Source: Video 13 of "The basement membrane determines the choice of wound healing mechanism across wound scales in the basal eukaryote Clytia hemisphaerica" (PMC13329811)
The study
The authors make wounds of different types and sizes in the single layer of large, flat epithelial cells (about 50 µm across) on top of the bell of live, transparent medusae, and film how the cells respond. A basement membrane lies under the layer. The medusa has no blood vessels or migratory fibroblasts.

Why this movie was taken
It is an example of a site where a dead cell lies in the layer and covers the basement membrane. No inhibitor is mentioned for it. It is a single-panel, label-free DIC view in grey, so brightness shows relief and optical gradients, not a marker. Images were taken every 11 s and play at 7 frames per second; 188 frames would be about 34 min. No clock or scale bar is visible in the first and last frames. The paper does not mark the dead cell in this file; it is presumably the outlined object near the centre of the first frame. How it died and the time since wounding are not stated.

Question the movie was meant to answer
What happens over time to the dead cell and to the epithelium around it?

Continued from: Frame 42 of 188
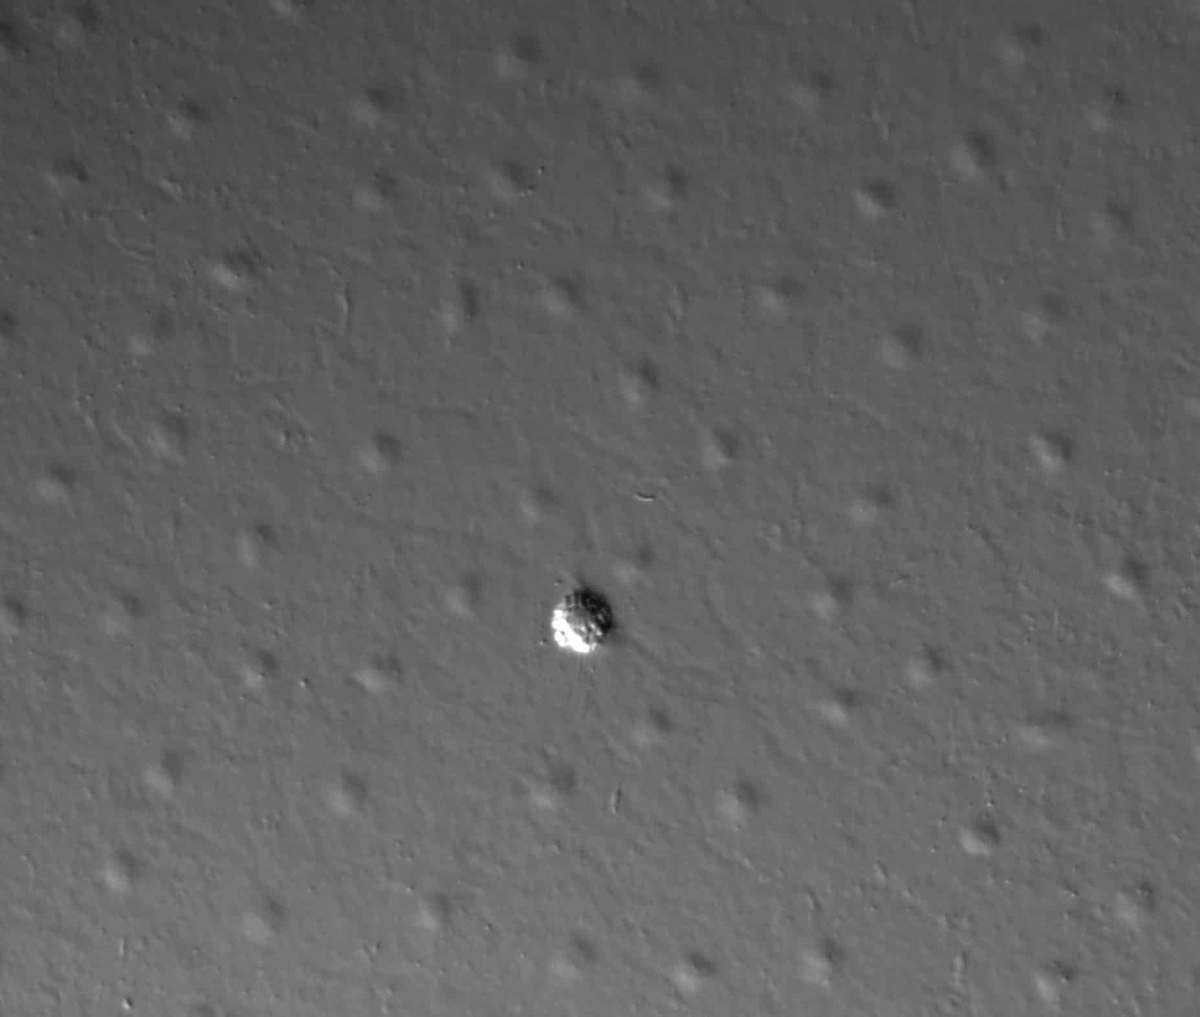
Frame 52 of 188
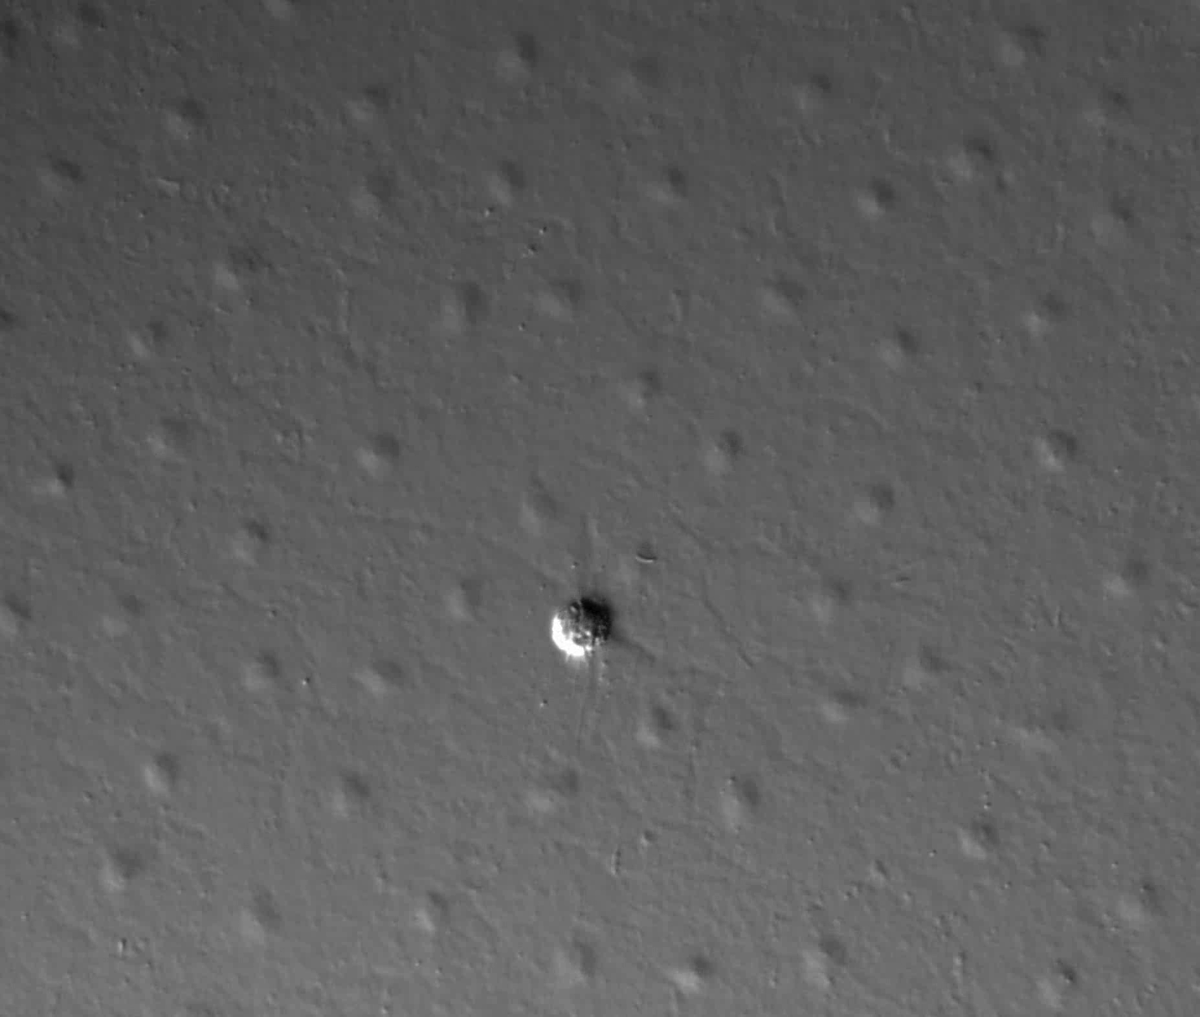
The epithelium around the corpse now shows a radial pattern, which suggests that its neighbours are under tension or drawn together there. Over nominally just under two minutes, the corpse's footprint barely changes, but lines running from its rim become clearer. One is distinct early, another extends from the opposite side later, and the one from the former basal corner persists. They may be borders between neighbours converging in a rosette, or folds in thin cells pulled toward the site. In the same study, a movie labelled as purse-string closure shows similar lines radiating from the margin as the wound narrows, and earlier work found that such closure leaves a rosette of wedge-shaped cells (PMC5735930). Contraction of the neighbours is therefore the likelier reading here, though nothing in this view reports actomyosin. Focus drift affects the lines' visibility, but their persistence makes a focus effect alone unlikely.

Small grains collect along the newest line, probably debris shed at the rim or beading of a stretched membrane. The corpse looks domed, as if it sits proud of the layer, but whether neighbours have met beneath it remains unseen. Nuclei almost hold their spacing over this interval, so most of the pull came earlier, and no lamellipodium is resolved.

The two streaks continue on their parallel course, one now passing beside the corpse.

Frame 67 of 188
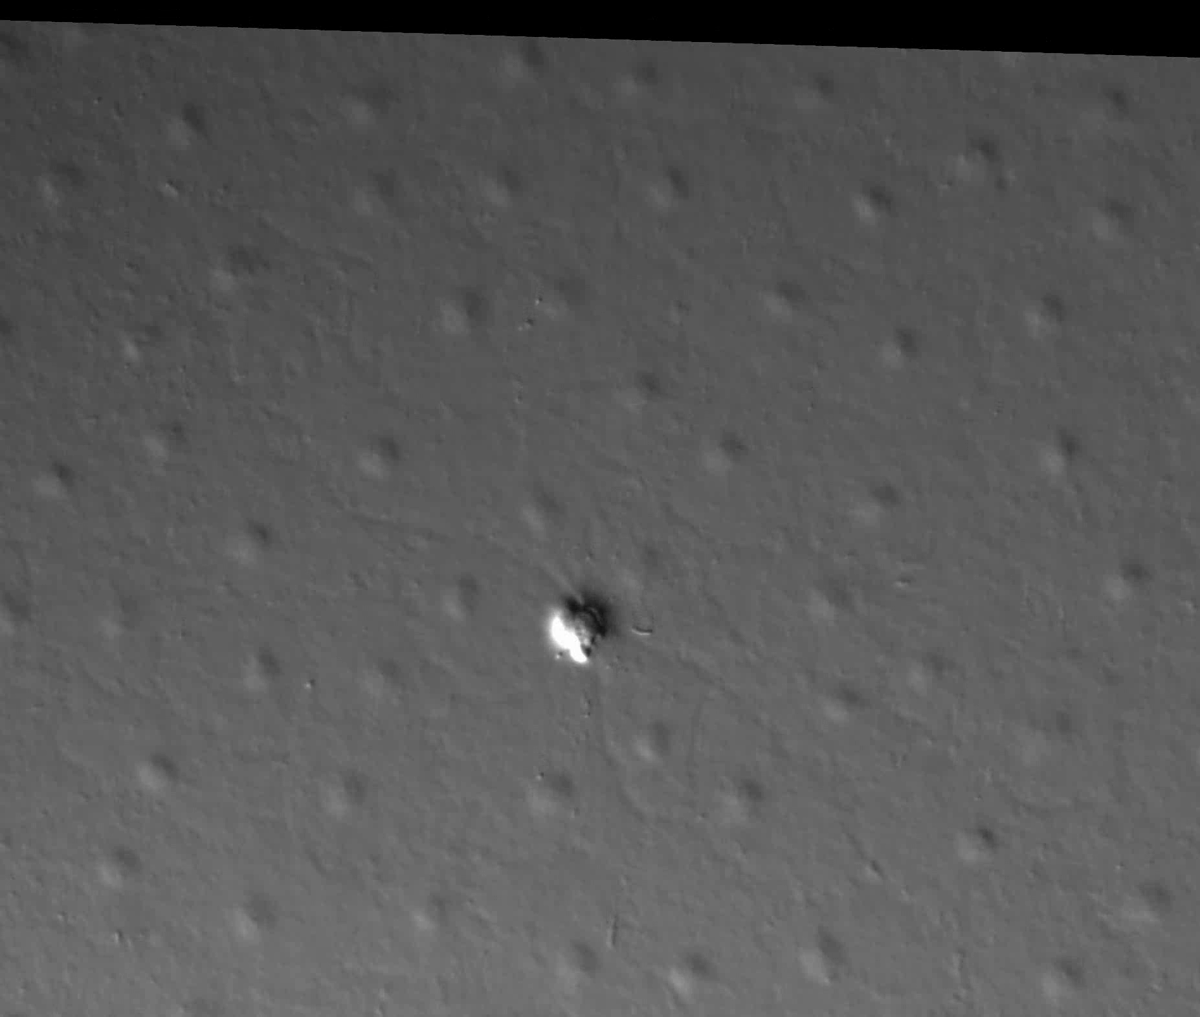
The corpse is losing its smooth shape, as if its packed remains are being squeezed out or are tearing free unevenly. Within the first minute or so a narrow spur grows from the rim near the grainy line, then it shortens and thickens into a stubby lobe by the end, leaving the once-round heap lopsided and notched. Pressure from a contracting margin could force debris out this way, but a tether to a neighbour stretching and then releasing could also do it. Stronger shading fits a taller mound.

One neighbour's nucleus, just beyond the spur, moves away from the corpse by about a fifth of the corpse's width and then stops, while others hold position. That cell may be relaxing as a contact gives way, or spreading.

The most distinct radial line fades and new ones fan from a different flank, so some are probably shifting folds, not only the rosette of borders I suggested. No lamellipodium is resolved, and the surface beneath stays hidden. The streak passes the corpse without joining it: it covers about a corpse's width while the corpse stays in register with the nuclei, so the corpse is held to the layer and the streak is not.

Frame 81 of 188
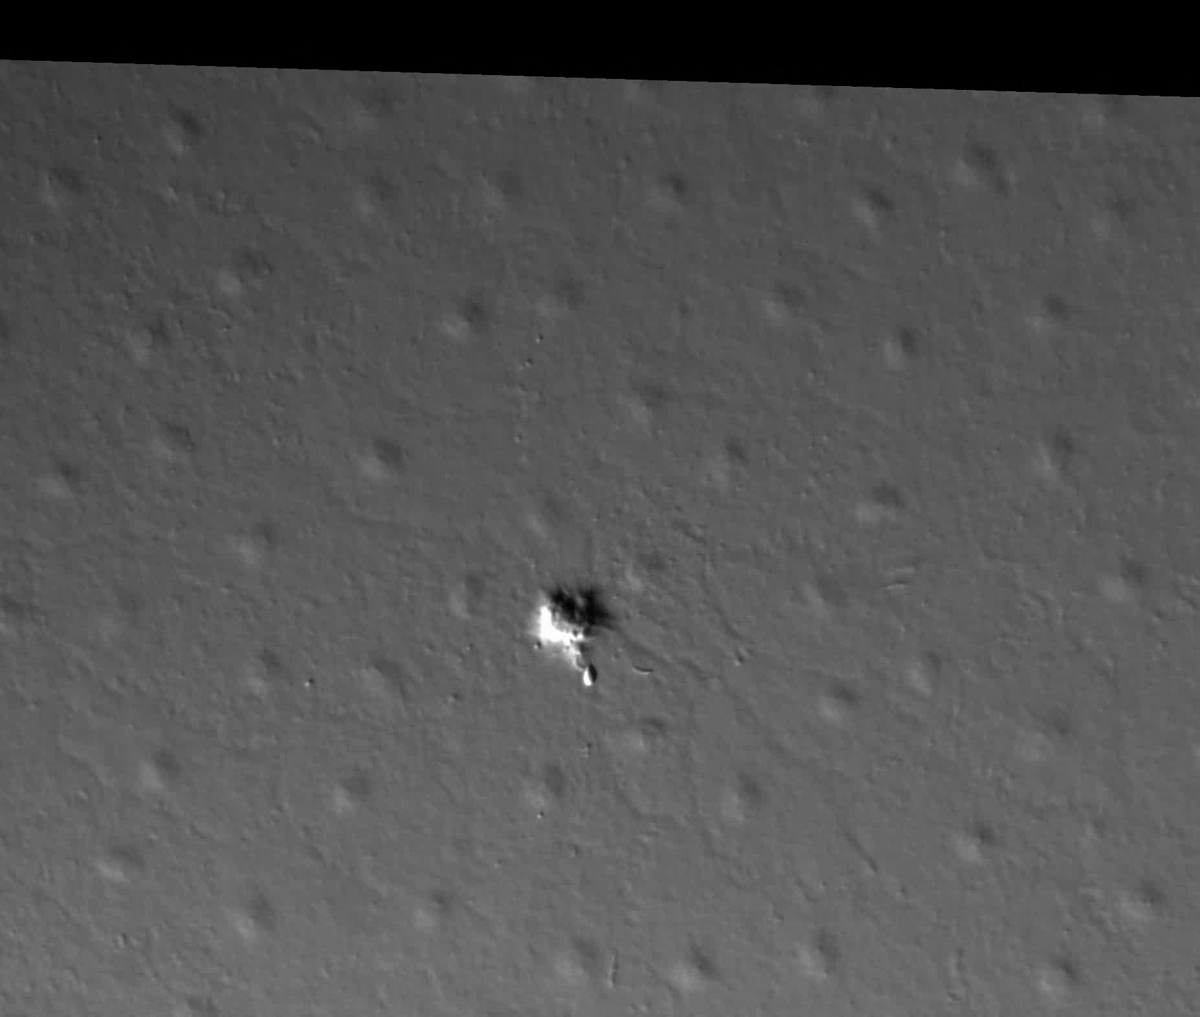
The corpse is breaking up rather than staying one compact heap. The lobe changes little at first, then over roughly the last minute it stretches into a thin stalk carrying a drop-shaped bead, still apparently joined to the mound. The rim becomes ragged and the outline about a fifth broader, so the remains are probably loosening and splaying out, perhaps above the layer. The small streaks shift exactly with the image-alignment border, so they stay fixed while the tissue creeps past; they are probably stuck to the coverslip, or lie in the optics. As the stalk lengthens, the bead keeps pace with the streak beside it. The bead has therefore probably stuck to the same fixed surface, and tissue creep may be drawing the stalk out. Contraction of the neighbours squeezing material out, or blebbing of failing membranes, could have produced the lobe first.

The neighbour on one flank develops a rough, wrinkled surface and a wavy line out to about a corpse's width or more from the rim. Its restriction to one side suggests local folding or ruffling, not focus alone. The line barely advances, so it is not clearly a lamellipodium. The nucleus that had moved away from the corpse returns partway and another on the far side edges inward, so the neighbours are again drawing in slowly.

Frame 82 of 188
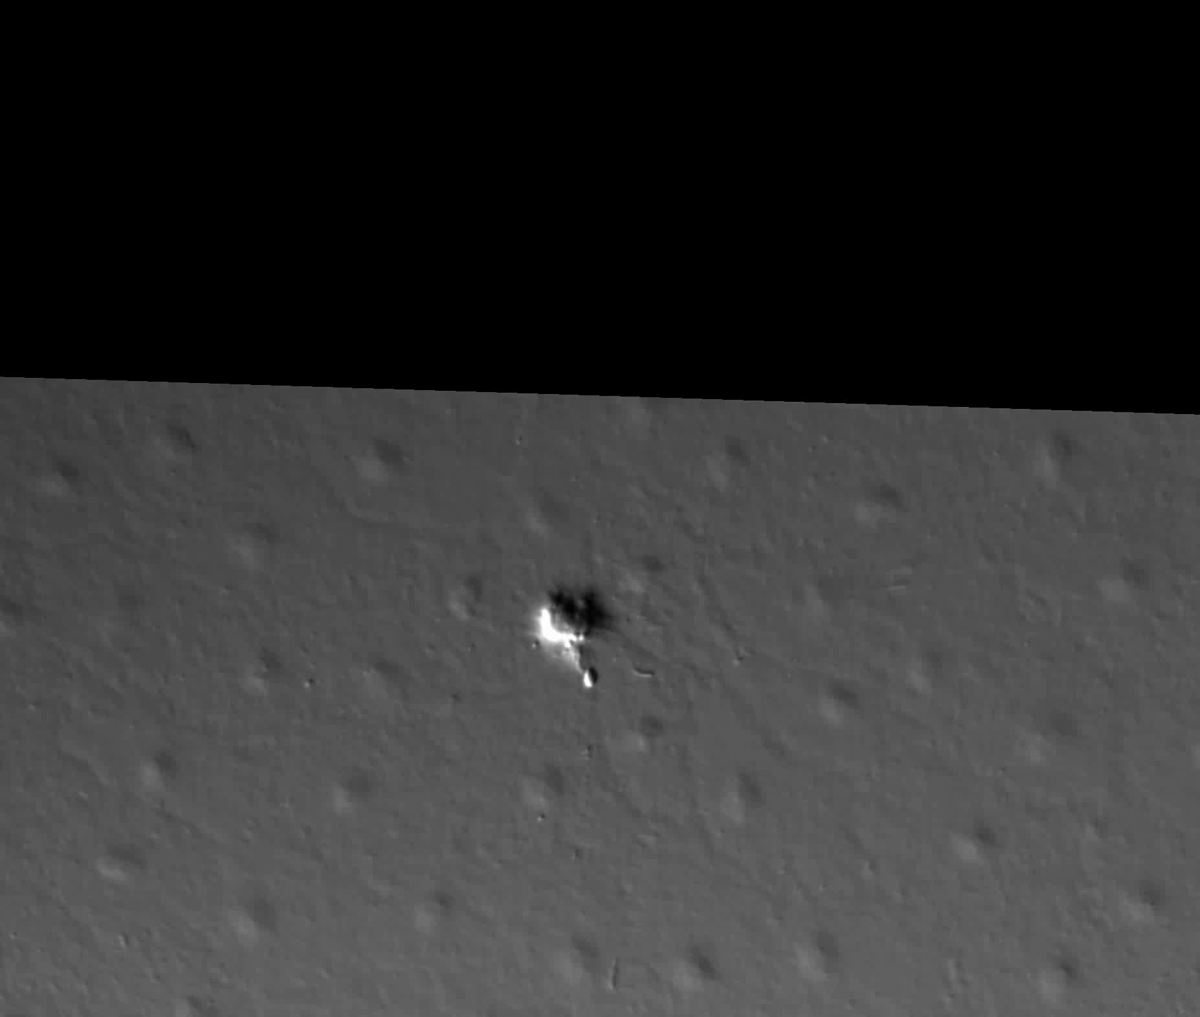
The corpse and the epithelium around it hold essentially the same arrangement. The mound keeps its footprint and ragged rim, and the bead stays joined to it. The bead looks slightly rounder and the stalk a little broader, but a softer focus could explain both, so I would not call this further breakup.

The imaged field jumps sharply relative to the tissue, by about four times the corpse's width, so either the medusa moved or the stage was repositioned, and the gap may exceed 11 s. Nearby nuclei keep their spacing through it, and the corpse stays in register with them.

The short streak beside the corpse also stays with the tissue through this jump, so it cannot be dirt in the optics. It is more likely stuck to the coverslip, which moved together with the medusa while the camera's view shifted. For the same reason the jump is no test of how firmly the corpse is held, because anything in the preparation would have kept its place.

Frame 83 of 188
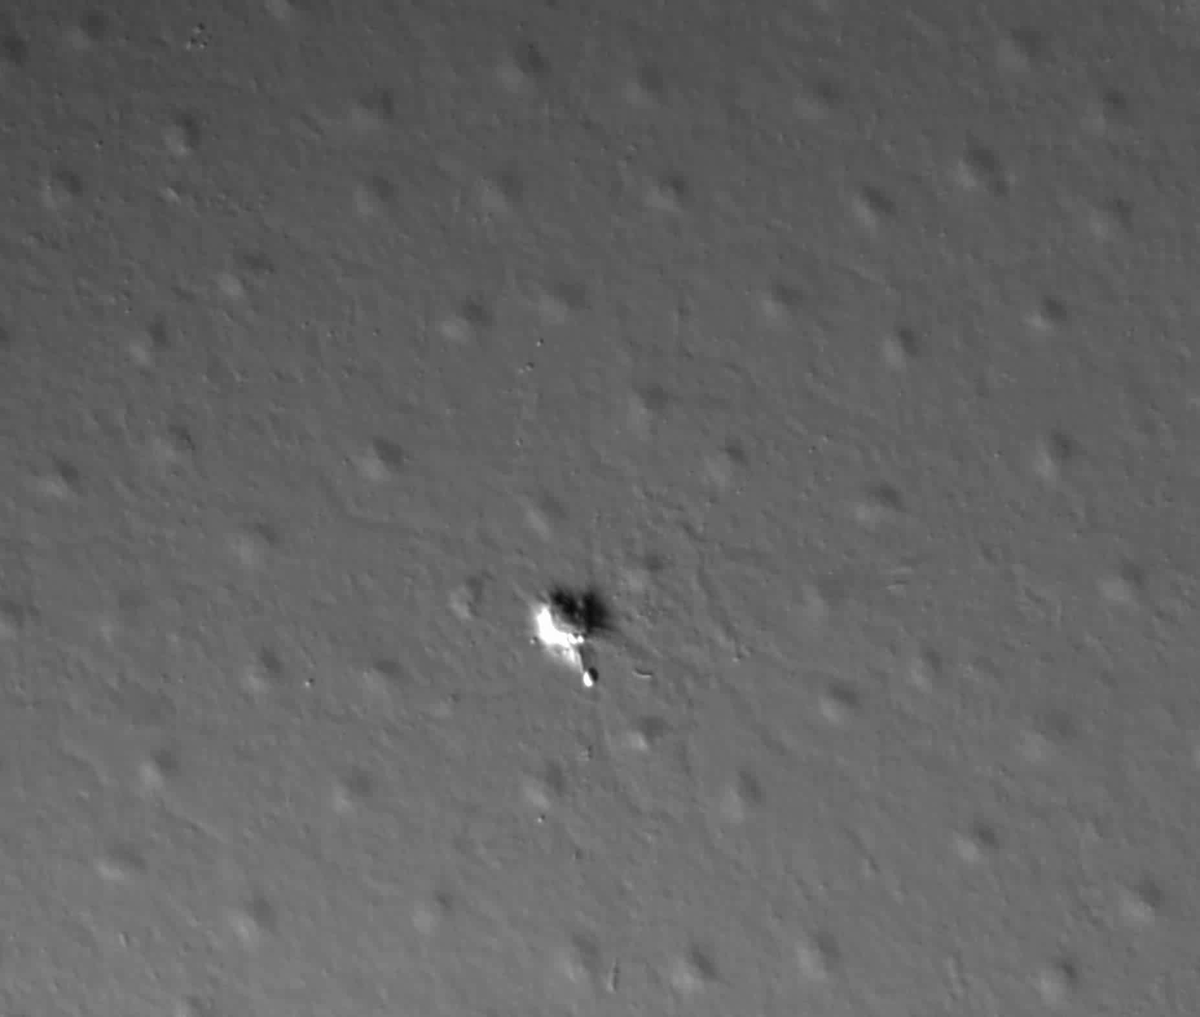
The corpse and its neighbours are essentially unchanged over this nominal 11 s. The mound keeps its ragged footprint, and the bead stays beside it on its stalk. The stalk looks a little narrower, but brightness and focus also changed, so this is not evidence that the bead is separating. Any further squeezing or loosening of the remains is slower than this interval can show.

The imaged field jumps again relative to the tissue, yet the corpse keeps its place among the surrounding nuclei. The short streak and bead keep theirs too, which fits a preparation moved as a whole, so this says little about attachment. The better evidence that the corpse is held to the layer is that it stayed with the nuclei while the streak crept past.

The newly visible region is unbroken epithelium with widely spaced nuclei and no obvious pull toward the corpse, so the disturbance still looks confined to cells near it. The wrinkled texture remains on one flank, with no clear lamellipodium, and what lies beneath the corpse is still hidden.

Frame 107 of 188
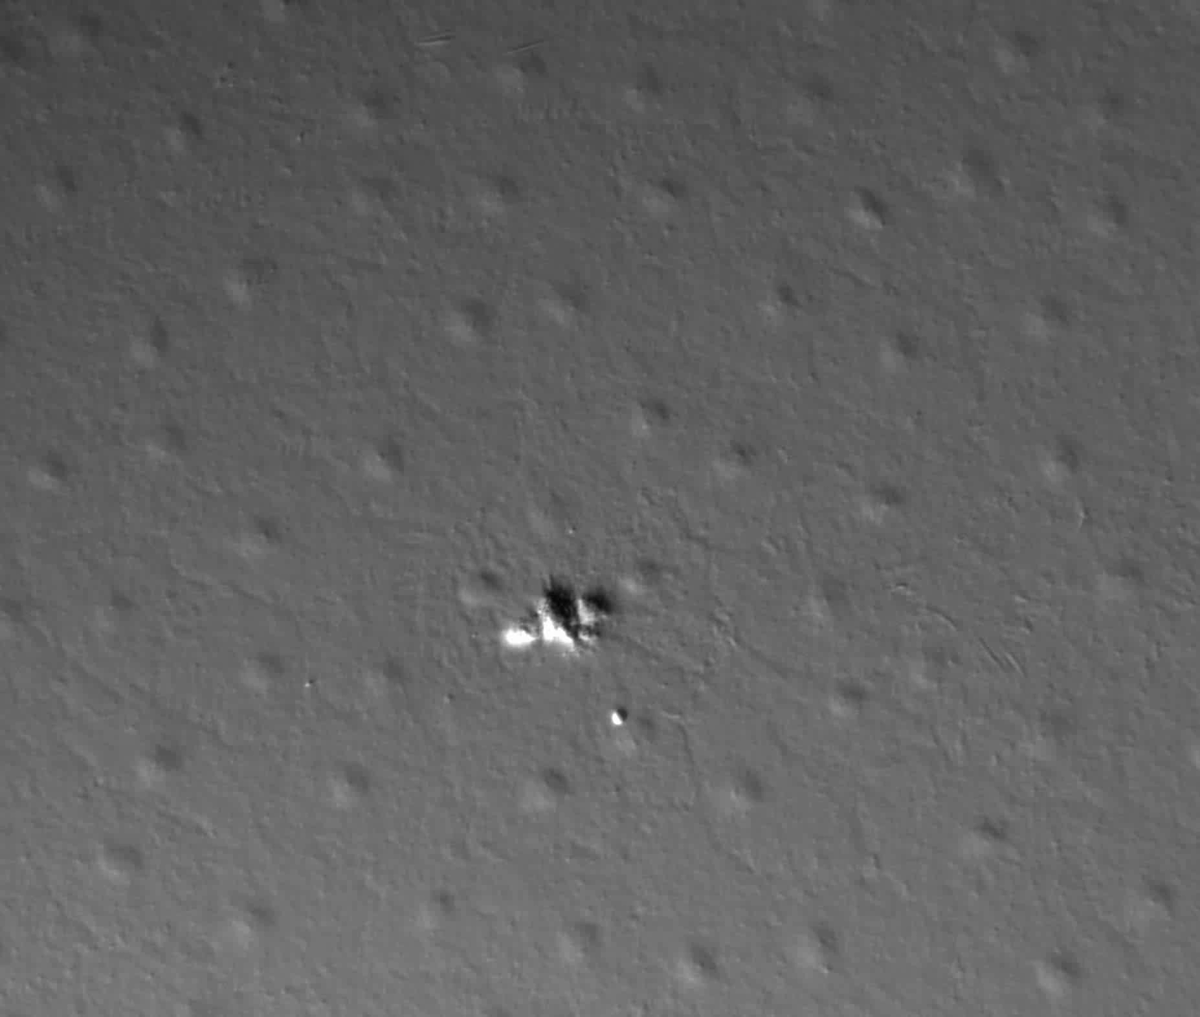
The corpse is fragmenting. Its stalk thins until the bead comes off within the first minute or two, and over nominally four and a half minutes the bead moves steadily away, leaving a gap of roughly a corpse's width. The mound then spreads sideways and clefts open, leaving three ragged clumps.

The bead crosses over a neighbour's nucleus, so it lies above the living layer. It keeps a constant distance and direction from the streak the whole way, as expected if both are stuck to the coverslip while the tissue creeps beneath. The bead was therefore probably pulled off and left behind, and its departure says little about active clearance by the epithelium.

That neighbour's nucleus and a few others around the site shift toward it, by roughly a sixth of the corpse's width at most, while farther nuclei barely move on average. This continues the slow drawing-in of nearby cell bodies. Contraction or spreading beneath the corpse could cause both this and the splitting, but closure underneath remains unseen. The pebbled, wrinkled surface now appears on the opposite flank as well, as expected of folding in cells pulled toward the site. No lamellipodium is resolved.

